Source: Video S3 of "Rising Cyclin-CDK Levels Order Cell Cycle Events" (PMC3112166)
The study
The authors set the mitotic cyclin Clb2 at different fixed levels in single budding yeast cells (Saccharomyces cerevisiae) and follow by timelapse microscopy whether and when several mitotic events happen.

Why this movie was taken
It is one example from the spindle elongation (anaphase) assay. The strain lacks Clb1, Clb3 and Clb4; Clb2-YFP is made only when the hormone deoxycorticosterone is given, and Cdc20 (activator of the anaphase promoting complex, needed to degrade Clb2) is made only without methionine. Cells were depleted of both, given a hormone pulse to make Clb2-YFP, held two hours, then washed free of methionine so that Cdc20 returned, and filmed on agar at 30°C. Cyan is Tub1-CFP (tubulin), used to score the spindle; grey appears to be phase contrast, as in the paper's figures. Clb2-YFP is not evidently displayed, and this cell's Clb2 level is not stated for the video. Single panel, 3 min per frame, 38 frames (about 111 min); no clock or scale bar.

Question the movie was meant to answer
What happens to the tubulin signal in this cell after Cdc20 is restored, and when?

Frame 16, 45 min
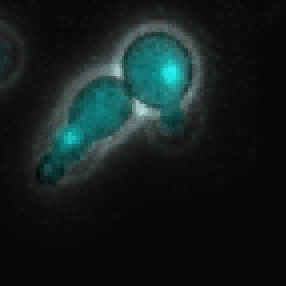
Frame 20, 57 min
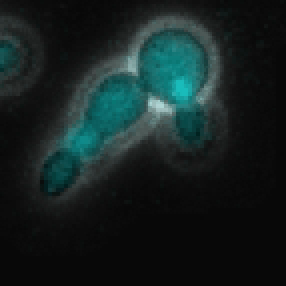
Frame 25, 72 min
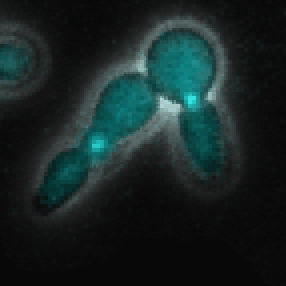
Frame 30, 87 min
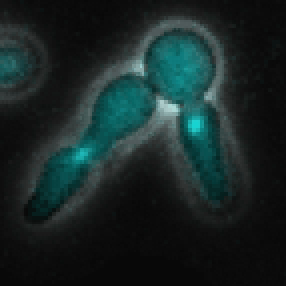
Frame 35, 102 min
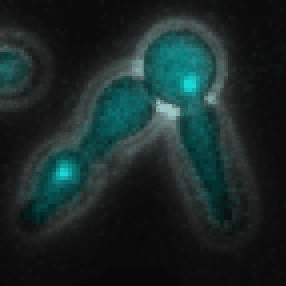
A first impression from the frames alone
Single compact microtubule foci cross the bud necks repeatedly without a visible spindle. Seen: each cell keeps one compact Tub1-CFP focus. The mother's enters its bud at 78 min, stays to 87, is back in the mother at 90, reaches the bud side of the neck at 105 and is in the mother again at 111. The daughter's enters its bud at 78, is back in the cell body at 81, at the neck at 84 to 87, and in the bud from 90 onward. Known: astral microtubules pulled by dynein or guided by Kar9 move poles and nuclei in yeast. Inference: with little Clb2, duplicated but unseparated poles are hauled as one unit. Forces that normally position a bipolar spindle would then move an unsplit pole, which could send the whole nucleus into one compartment. Shuttling alone is not diagnostic, because a short bipolar spindle can also shuttle.

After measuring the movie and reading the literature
Microtubule dots cross yeast bud necks without spindles
After dividing once, two sister yeast cells each grew a new outgrowth and kept a single microtubule dot that moved back and forth through its narrow base, with no clear spindle, resembling a movement already known for spindles in stalled yeast.

What cannot be told comes first: this movie has no pole or nuclear label and no Clb2 readout, so pole number, nuclear movement and motor cause are untested.

The movement itself is real in 2 of 2 cells, a single sister pair. After anaphase both cells make an outgrowth at about 39 min and keep one compact tubulin focus. In the mother it is 6 to 11 px inside the bud at 78-87 min, back in the mother at 90-102, briefly about 4 px inside the bud at 105 and back at 108-111. In the daughter it passes the waist at 78, returns at 81, sits at the waist at 84-87 and lies beyond it in 8 of 8 frames from 90 min. The daughter's waist is probably a new neck, but this strain also forms waisted buds by repeated tip growth (Figure 2A).

Whether the foci are unsplit poles is less clear. With equal fit windows the mother is dot-like in 17 of 17 late frames (16 of 17 in the wider window), like S2 before spindle formation and unlike S2's later bar. The daughter is compact from 90 min but elongated along the cell axis around its crossings, as a short spindle or an astral bundle would look. Against the test itself, S4's formed spindle reads dot-like in 15 of 38 frames, or 6 of 39 in the wider window. An earlier comparison of mine used unequal windows and overstated the contrast; it is withdrawn.

My preferred reading is that little Clb2 is left after anaphase, poles stay together, and astral microtubules move them as one: about 65% for the mother, 45% for the daughter. The paper says Clb2 depletion leaves this strain with unseparated poles (Figure 1C), and that Clb2-YFP is degraded as anaphase proceeds. The main rival is a very short spindle, since S4's short spindle shuttles among three necks.

No other movie opened (0 of 3) repeats two-way crossing by an unsplit dot; S2's dot only stays in or at the smaller lobe before its bar forms.

Figure 5B appears to show this cell only to 45 min, and the text mentions pole mobility without neck crossing. The nearest opened paper, PMC5365125, already shows poles and spindle repeatedly crossing the neck after Cdc20 depletion. What remains new is an apparently unsplit focus doing this with Cdc20 restored, clear in one cell. It is a modest new case of a known kind. Labelled poles and nuclei, filmed every 10 to 20 s, would settle it.

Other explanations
1) A very short bipolar spindle that shuttles like S4's: about 25% mother, 40% daughter. For: S4 shuttles and reads dot-like in 6-15 frames; daughter f24-30 is elongated along the neck axis, as a short spindle or a pole with an astral bundle would be. Against: mother compact throughout f22-38; daughter compact again f31-38, when a spindle should lengthen, not shorten.
2) Single unduplicated pole: about 8%; not separable optically. Against: outgrowths were 40-70 min old.
3) Daughter has no new neck, only a waist from renewed tip growth as in Fig 2A: about 25% for the daughter. Against: anaphase had completed and the mother budded at the same time. The mother's crossings are unaffected.
4) Only the focus passes and the nucleus stays behind: not excluded.
5) Drift, focus or overlap: about 2%.

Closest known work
Nearest: PMC5365125 (opened, keyword passages). Same: SPBs and spindle repeatedly cross the neck, in Cdc20-depleted cells. Differs: bipolar spindle and APC arrest there; compact, apparently unsplit focus and restored Cdc20 here. Left as new: only repeated two-way transit by an apparently unsplit focus, in one clear cell.
PMC1550386 (opened) and PMC2865516 (opened): unseparated poles when Clb1-4 or all Clbs are lost; no neck crossing in passages read.
PMC4572706 (opened): DYN1-dependent neck-spanning nuclei after drug treatment; short spindles.
PMC7470843 (opened): old pole contacts the bud by onset of separation; no transits of the unsplit pair found. Shaw 1997, cited there, not opened.
PMC2289680 (Palmer 1992): could not be opened.

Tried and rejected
The a check p-values and medians are withdrawn: unequal fit windows and non-independent frames; replaced by a check. Mother-centre drift correction too coarse; replaced by notches. First daughter width profile ambiguous; redone from the old neck, discarding frames before f14 where the axis was mis-set. Fig 5B scale bar not used: it implies a mother about 2 µm wide, so micrometre values assume a mother of about 5 µm. Seven search queries on shuttling or unsplit poles (34-36 in part) found no report of unsplit poles shuttling at low Clb2; key 1990s papers are outside the collection.

